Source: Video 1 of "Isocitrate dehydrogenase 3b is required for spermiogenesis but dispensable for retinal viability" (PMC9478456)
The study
The authors use mice carrying a CRISPR/Cas9 deletion in Idh3b, which encodes the β subunit of isocitrate dehydrogenase 3, a TCA cycle enzyme. They compare homozygous knockout mice with heterozygous (HET) mice, used as controls, and examine metabolism, the retina, the testis and sperm.

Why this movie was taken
It is part of the examination of sperm cells from the cauda epididymis, where mature sperm are stored. The tissue was dissected in 1 ml α minimum essential medium and the released cells were recorded live on an EVOS FL Auto 2 imaging system. This movie is the HET control; the file's own caption says only "Video 1", so the genotype comes from the text. It is a single panel of transmitted light, with no fluorescent marker or colour code. No clock or scale bar is visible in the frames supplied; frame interval, magnification and the animal's age for this recording are not stated.

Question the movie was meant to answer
What do the cells from the cauda epididymis of a control male look like, and do they move?

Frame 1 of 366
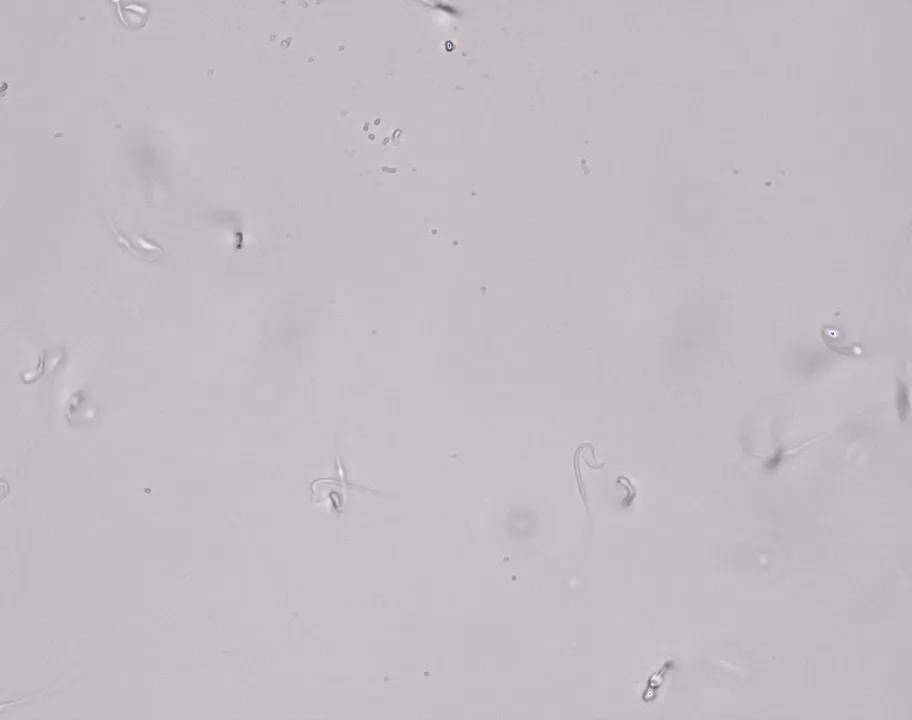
These are sperm released from the cauda epididymis of a control male. A mouse sperm has a hooked head carrying condensed DNA and the acrosome, a midpiece whose axoneme is wrapped in mitochondria, and a long, thinner principal piece. Dynein motors along the axoneme burn ATP to slide microtubules and bend the tail. From other work, glycolytic enzymes in the principal piece supply much of this ATP, while midpiece mitochondria add oxidative ATP. IDH3 serves the latter, oxidising isocitrate in the TCA cycle and yielding NADH. Cauda sperm are stored nearly quiescent; dilution into bicarbonate- and calcium-containing medium normally raises cAMP and starts the beat. The HET animal should show what sperm with one intact Idh3b copy can do, as the baseline for the knockout.

Here the sperm are already dispersed and mostly separate. One lies nearly flat in the focal plane, its curved front end running into a thicker stretch, probably the midpiece, that tapers into a faint tail. Others are blurred or foreshortened, so they lie at different depths or angles and their tails are only partly visible; apparently tailless bodies need not be broken cells. Several flagella are bent, which suits beating but also fits stationary, curved tails. One frame cannot establish motility.

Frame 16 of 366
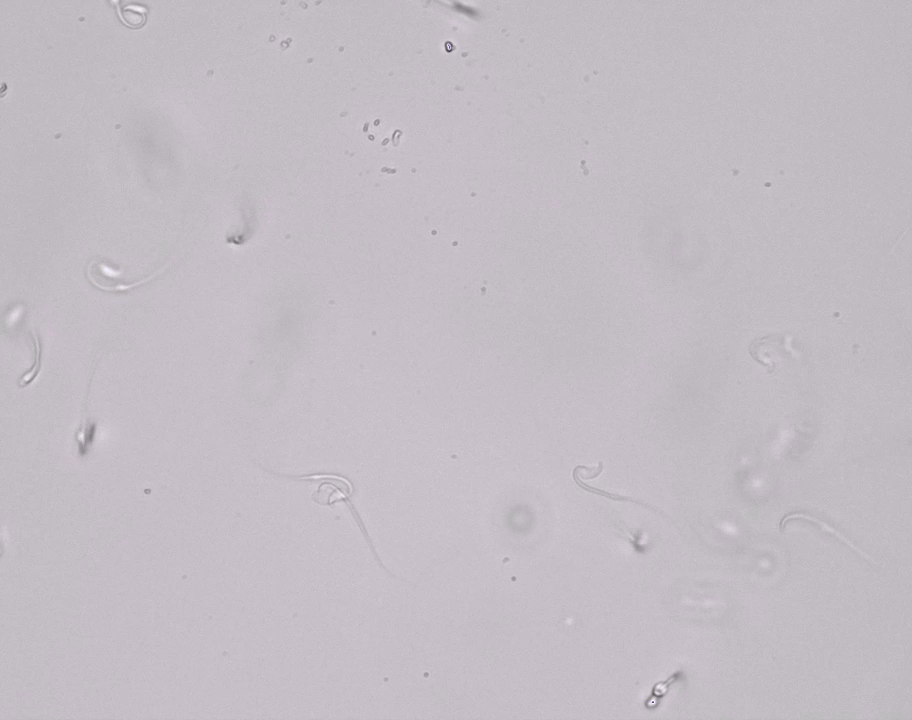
The control sperm are motile: their axonemes are bending, so dynein has ATP to work with. The flat-lying sperm shows this best. Its hooked head, the bend behind it and its midpiece turn together through about a sixth of a turn while the cell stays almost in place. In other work, mouse sperm loosely tethered at the base of the head spin about the attachment in this way [PMC4354980], so this head is probably stuck to the dish and the flagellum pivots the cell rather than propelling it.

A free neighbour passes across that tail, changing outline as it goes, and several heads alternate between broad and narrow, as a flat mouse sperm head would when the cell rolls. Small particles hold position while sperm move in different directions, which argues against simple drift. Two sperm lie with their heads overlapping, and each swings its own tail to a new direction. A ring-shaped sperm at the field's edge, its midpiece curled round toward its head, flexes but stays put, and a compact cell whose tail rises out of focus barely moves. Without a frame interval, beat frequency cannot be given, nor does movement reveal the ATP source.

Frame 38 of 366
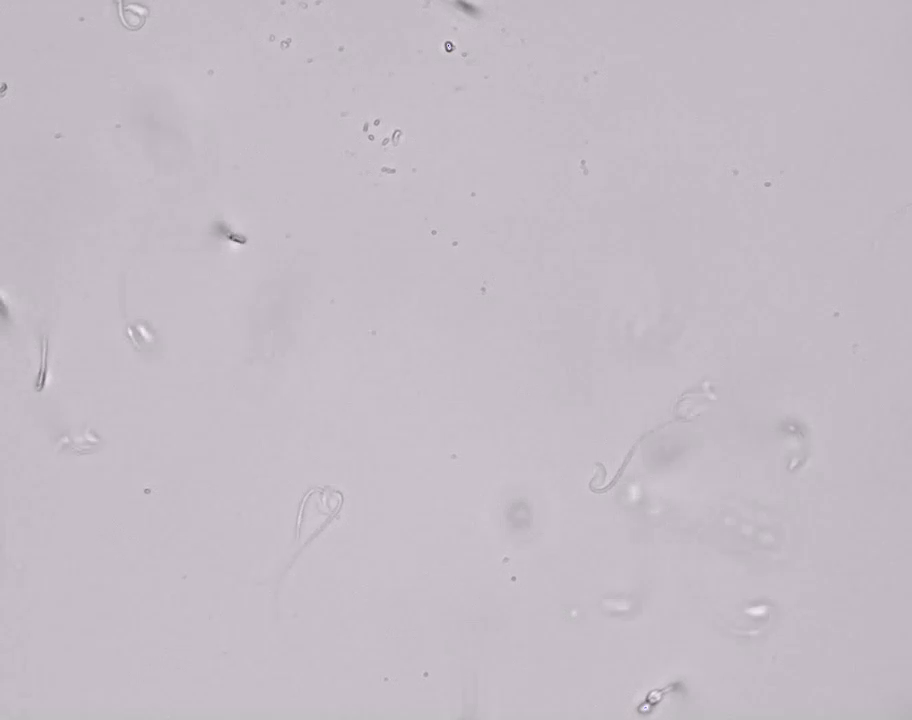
The control sperm keep beating, and the tethered one keeps pivoting as a unit. Its head, proximal bend and midpiece rotate together through about a fifth of a turn in the same sense as before, slowly at first and then faster, while the bend stays a tight U. Holding that shape while the whole cell turns fits dyneins biased toward one side of the axoneme and working against a small attachment; flow from passing cells could add a push, but would not readily explain so tight a bend.

A free neighbour advances head-first with its tail trailing, and its head turns from broad to narrow and back to broad. That fits rolling during propulsion, which a non-planar beat would produce. It ends beside the tethered tail. Other sperm turn edge-on almost in place, so movement need not mean progress.

The two sperm with overlapping heads sweep their tails from opposite sides round to the same side until they lie close together, so both axonemes are active. The ring-shaped sperm at the field's edge flexes its loop slightly without leaving, while the compact cell only tilts.

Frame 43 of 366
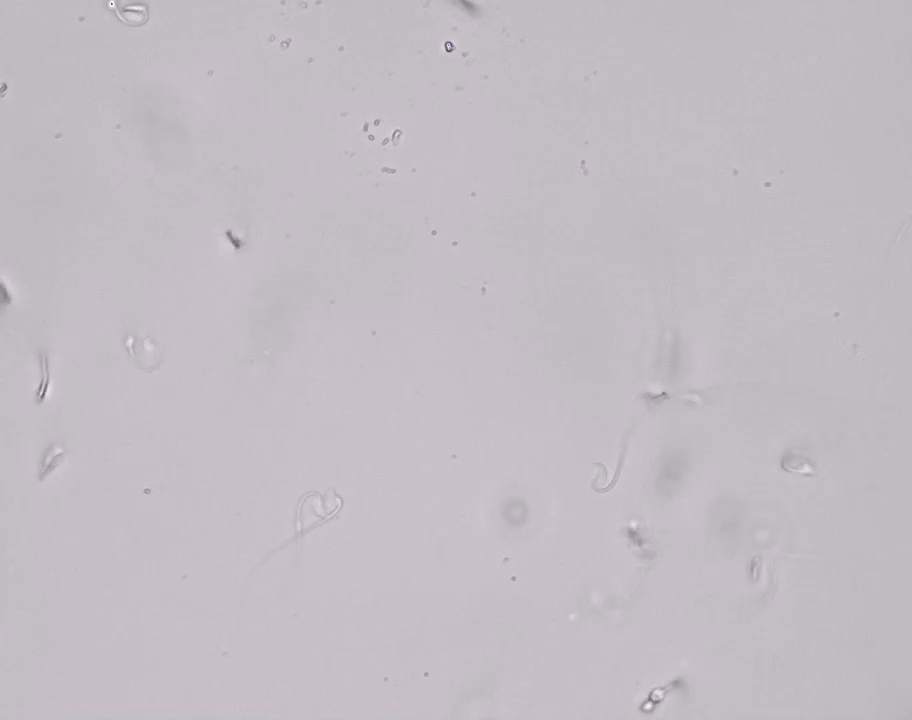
The control sperm are working on two timescales: free cells reorient within a frame or two, while the tethered sperm turns slowly and keeps its shape. In this short interval its head, deep U and straighter stretch behind rotate together by only about 20 degrees, and the far end fades from focus. The bend near the head is therefore being held while the cell pivots. Sustained dynein force could do this, as could a stiff front region turned by beating farther back.

The neighbour beside that tail turns from a broad, folded outline to a thin, edge-on head with its tail stretched behind, then foreshortens, moving little once edge-on. Deeper sperm flip between broad and narrow almost every frame, probably rolling too fast to follow a beat cycle here.

The pair with overlapping heads sweep their tails until they cross. The ring-shaped sperm at the field's edge flattens its loop and lifts a bright bead, probably a cytoplasmic droplet at the end of its midpiece, into view. Its axoneme is therefore bending even though the cell goes nowhere. The compact cell remains unchanged.

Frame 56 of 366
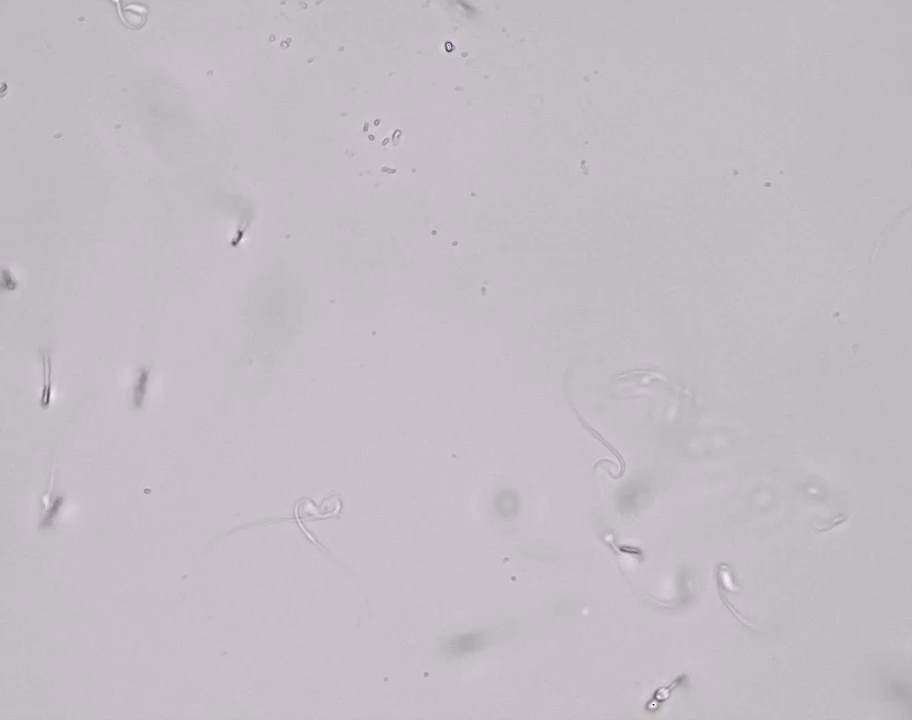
The tethered control sperm keeps turning slowly and smoothly, and its flagellum now carries opposing bends. Its head, hook and midpiece rotate together by about another sixth of a turn, while the newly focused distal tail curves the other way, leaving an S shape. Dyneins on opposite sides of the axoneme probably dominate in the two regions, as happens when bends travel tailward, but the far end was out of focus earlier, so propagation itself is not shown.

Free cells still change faster, flipping between edge-on and broad heads. One sperm swings its blurred tail around a head that stays almost in place, so it too is probably stuck while beating.

The pair with overlapping heads opens into two long tails, both tapering to thin ends and pointing apart, so two separately driven axonemes are at work. Mouse sperm loosely tethered to each other in duos are known from other work [PMC4354980]. The ring-shaped sperm springs back from its flattened loop, showing recurrent bending on the spot, and the compact cell shows only a slight tilt.

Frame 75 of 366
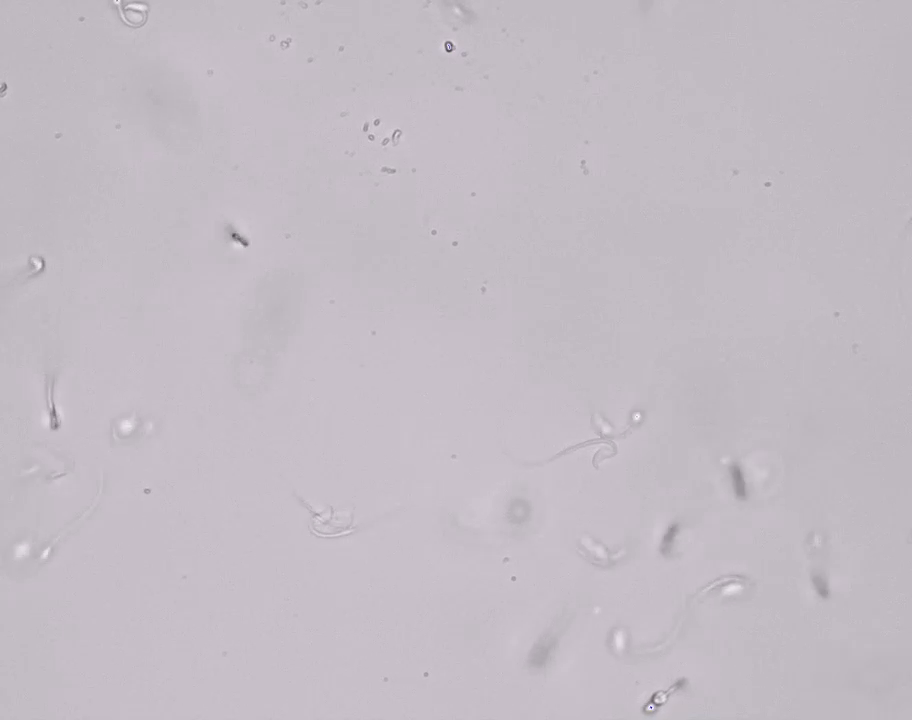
The tethered control sperm goes on pivoting the same way, its head, hook and tail together turning by about another fifth of a turn, slowly and then faster. Its tail tip, upturned partway through, finishes bent the other way. That reversal fits a bend leaving the tip, though changing depth could also alter the outline.

The free neighbour makes little headway: its head flips from edge-on to broad beside the tethered cell, then its midpiece folds sharply across the tethered bend and stays there. Contact probably hinders it, although the two may only overlap.

Progress does occur elsewhere. A sperm at the field's edge advances steadily with its tail behind, and a deeper cell drifts consistently while its head turns, against still particles. In the joined pair, the tails swing apart to the opposite side of an anchored centre, each on its own course. The ring-shaped sperm flattens its loop again and recovers, so it too is still beating.

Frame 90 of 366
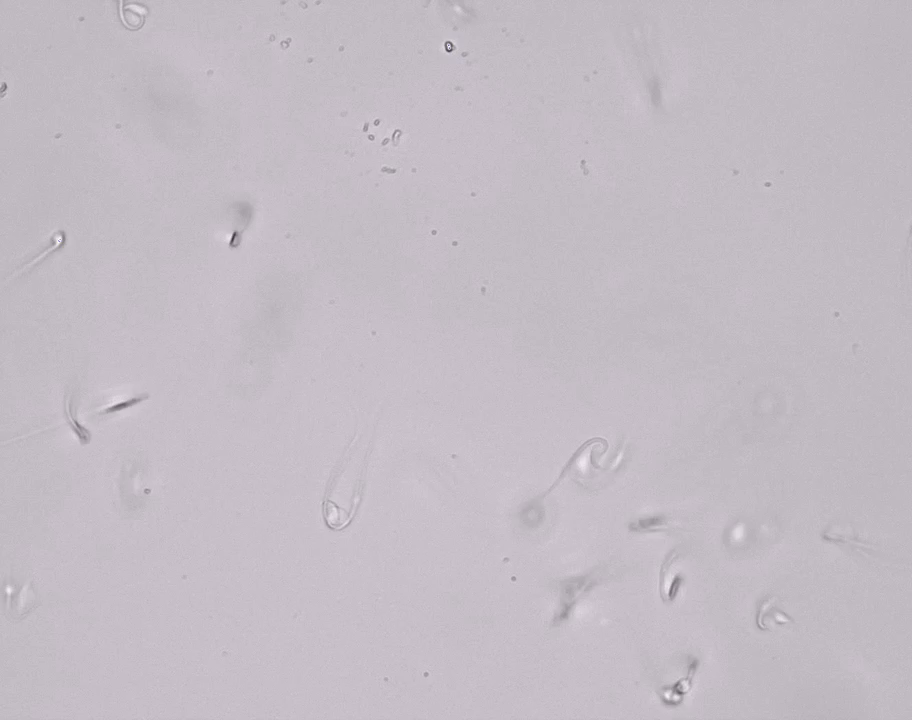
The control sperm sustain their beating, and the pair joined near the heads now reverses: its tails, spread wide before, swing up and close until they run almost parallel, while the centre stays anchored. Opening followed by closing fits repeated bending strokes rather than one passive relaxation, with opposing dynein sets probably alternating in each axoneme.

The tethered sperm slows, turning by only about a twelfth of a turn in the same direction with its hook almost unchanged. The free neighbour unfolds beside it, turns edge-on with its tail straight out behind, and a broad sperm, probably the same cell, then lies within the curve of the tethered tail. The hook barely deforms, so overlap at different depths now seems likelier than the hindering contact I suggested.

The sperm near the field's edge keeps advancing head-first, its tail trailing in focus, so its beat yields steady propulsion. By contrast, a foreshortened cell beyond it turns repeatedly on one spot, probably stuck with its tail running through depth. The compact cell is disturbed for the first time: a free sperm swims up to it, overlaps it, and its tail tips to a new angle as it shifts by about a head length. The ring-shaped sperm keeps flexing in place.

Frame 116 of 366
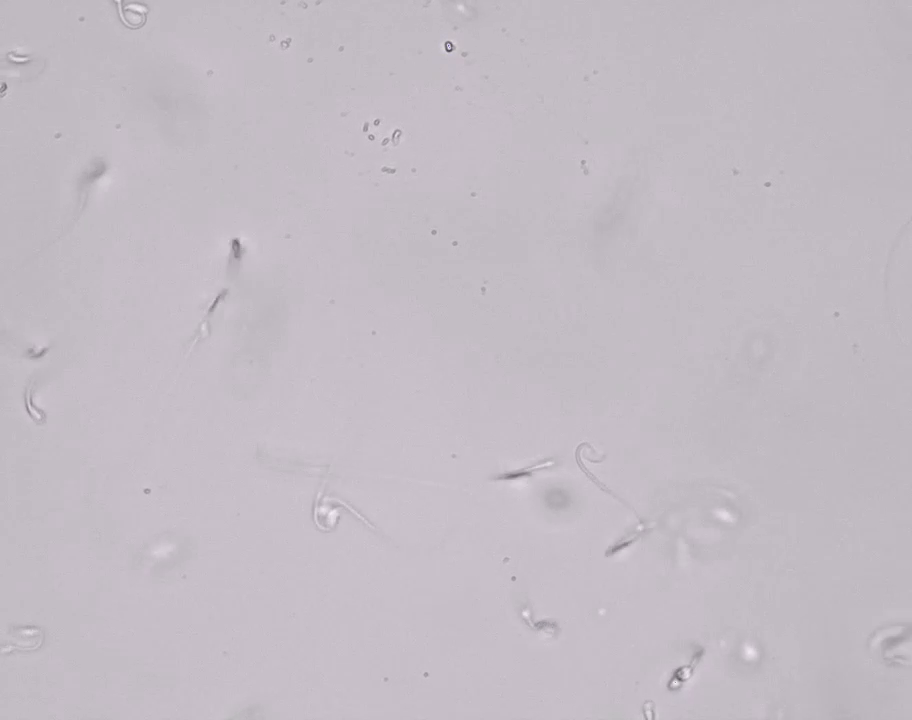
The control sperm's motility shows most clearly in free cells that both travel and steer. One leaves the pair near the field's edge head-first, its tail trailing, then turns toward the cell stuck on one spot, its head alternating between broad and edge-on. The earlier advancing sperm also continues, then veers and blurs as it changes depth. Asymmetric beating probably bends these paths, though nearby surfaces or neighbours could help.

The tethered sperm turns smoothly through roughly another fifth of a turn, head and hook included, and so completes its first full revolution since the recording began, with no return stroke. Pivoting at an adhesion under a sustained, one-sided bend explains this better than alternating dynein strokes along the whole tail; flow from neighbours may contribute. The cell beside it, probably the former neighbour, emerges across the hook without distorting it, as overlap would allow.

The joined pair swings its tails together to one side, then spreads them apart, so each axoneme bends on its own schedule. The sperm that overlapped the compact cell swims clear, leaving it displaced but still in place, so neither stuck to the other. The ring-shaped sperm goes on flexing without travelling.

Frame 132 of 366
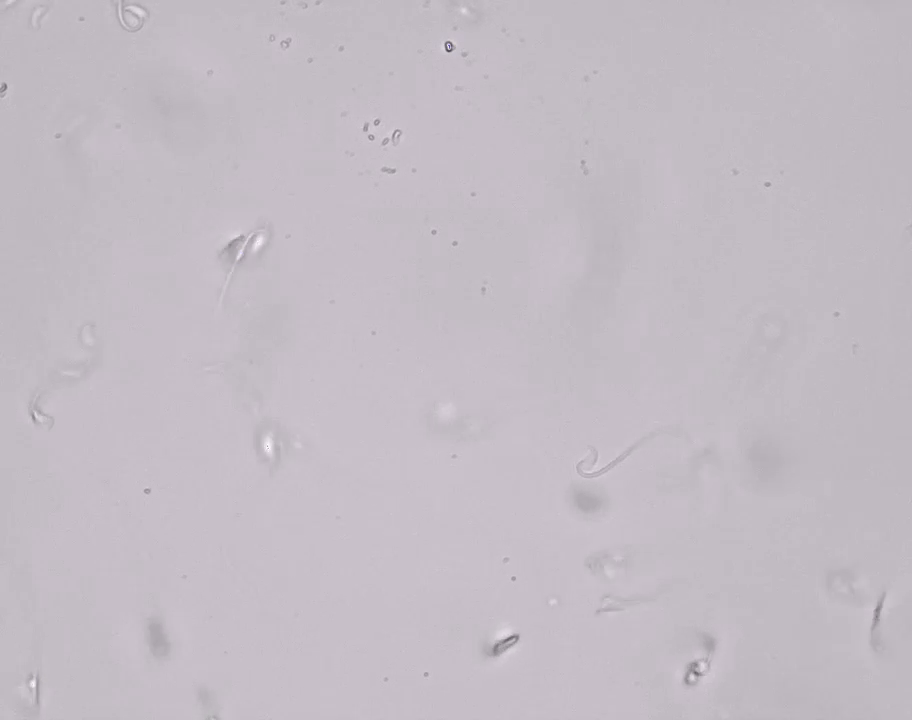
The tethered control sperm pivots almost as a rigid hook while its distal flagellum still flexes. Its head and proximal bend turn together with the tail through roughly another quarter turn, with no return stroke, which strengthens the case for rotation about an adhesion. Farther back, the tail curves the opposite way, so dynein-driven bending probably continues there, although flow from nearby swimmers could add to the swing.

Free sperm still convert beating into travel. One closes gradually on the stuck sperm ahead of it, its head flipping between broad and edge-on, until the two overlap. Others by the tethered cell shift only slowly despite repeated flips, so rolling does not guarantee speed.

The joined pair I called anchored now moves steadily away and its tails fade from focus, so its attachment to the dish has loosened or was never firm. Still particles rule out bulk drift, which favours self-propulsion. The ring-shaped sperm keeps flexing on its spot.

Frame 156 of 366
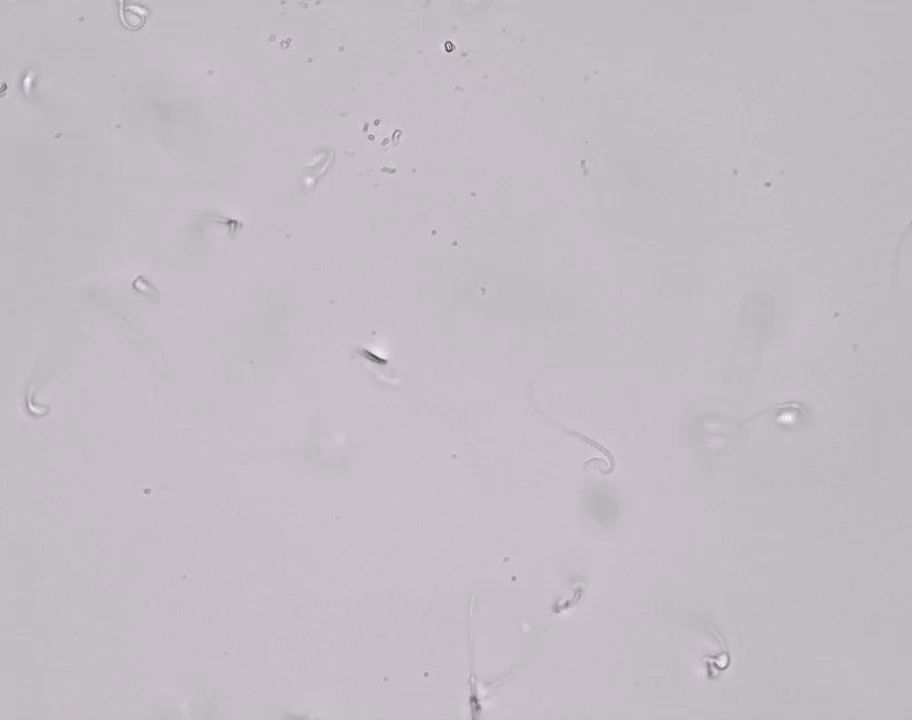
The tethered control sperm pivots through about a third of a turn in the same direction, its head turning with the hook. It has now made more than one and a half turns since the recording began, so stored elastic strain is an unlikely driver: a bent tail springing back would stop or reverse. Dynein beating with a constant one-sided bias, about a small attachment near the head, fits better, though flow may help. In other mouse work, tethered sperm that cannot roll spin steadily in this way, in a direction set by which face of the head is down [PMC4354980]. The pace here is uneven: a gradual swing, almost a pause, then a quick step. Its far tail keeps the opposite curve.

The free sperm that had overlapped the stuck one ahead continues beyond it, tail trailing, while the stuck cell turns in place, so that contact produced no lasting adhesion. Below the tethered cell, two sperm swim one after the other to the field's edge, where their tails diverge behind them, while a third flips but gains little ground. The compact cell has turned enough to bring its curved tail into view and has shifted by more than a head length, so it is loosely held and probably beating. Progressive and non-progressive cells thus share the same medium, so attachment, orientation or beat shape probably differs among them.

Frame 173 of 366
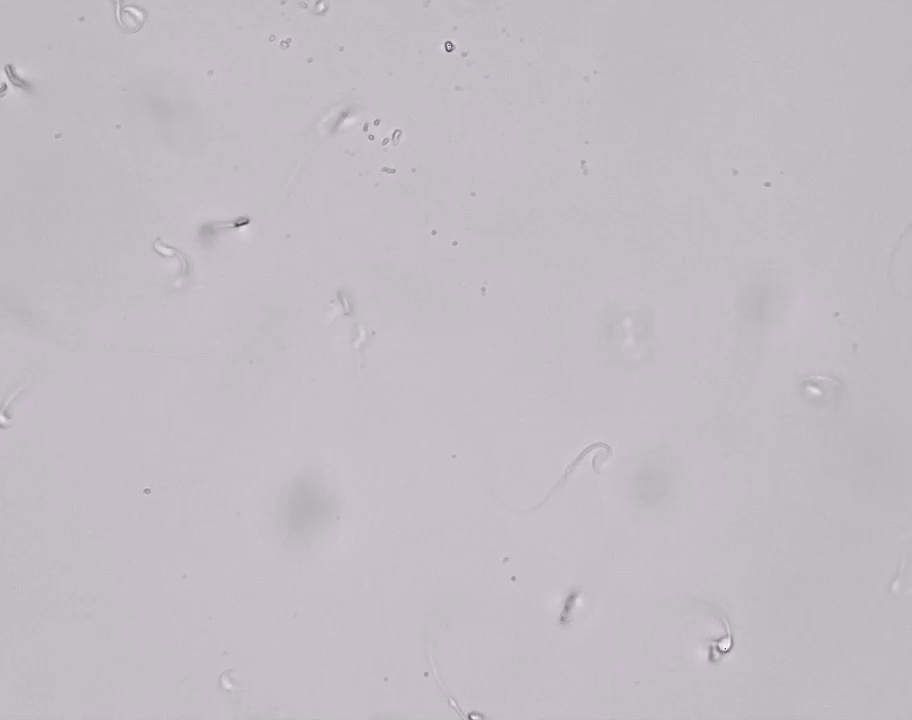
The tethered control sperm goes on turning about its attachment, nearly another quarter turn without reversing. Its head stays in place while the proximal bend moves around it, so the anchor is probably at the head itself. The hook and opposing distal curve are largely kept, the latter only becoming shallower, and no bend clearly travels to the tip. A sustained one-sided dynein bias still fits, but a largely preserved shape makes passive turning harder to exclude than I implied; still particles argue against bulk flow, not local currents from neighbours.

Free sperm show clearer self-propulsion. A deep cell beyond the tethered one moves steadily away as its head alternates in appearance, so rolling and progress coincide. The central sperm advances more modestly, its tail trailing. Below the tethered cell, the flipping sperm stays on one spot.

A hooked sperm swims out at one edge while others enter elsewhere, so the motile population in view keeps exchanging.

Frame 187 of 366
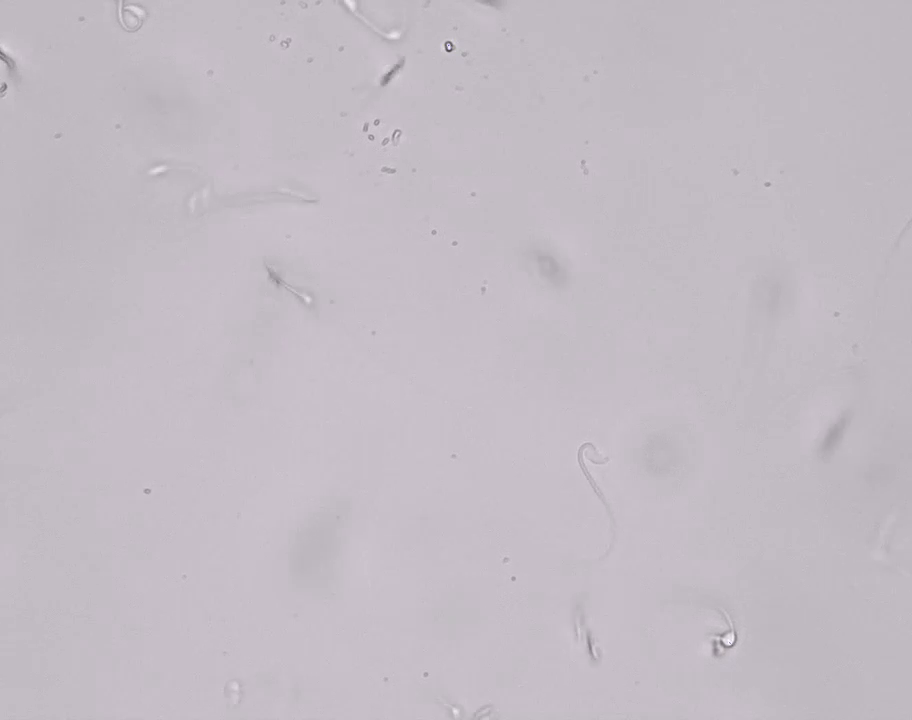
A stuck control sperm comes free: the cell that had turned on one spot since the start moves off, first as a blurred head leaving its place, then edge-on with its tail stretching out behind. Its attachment was therefore reversible, and its flagellum stayed active throughout; in other mouse work such transient attachments end in free swimming [PMC4354980]. The cell flipping beside it stays put a little longer, then shifts away abruptly. The cell by the still particles passes them head-first, flipping between broad and edge-on.

The central sperm extends its tail, appears folded into a loop, then straightens edge-on, ending modestly farther ahead. A deep bend followed by recovery fits an active stroke, though rolling could produce part of the folding. The sperm below the tethered one flips, gaining little ground.

The tethered sperm turns smoothly through roughly another fifth of a turn in the same sense, its head turning with the hook and its far tail keeping the opposite curve. The bend behind the head lies toward the head's convex back, away from the opening of its hook. In other mouse work, calcium and pH signals bias bends toward or away from the hook; such a bias could act here.

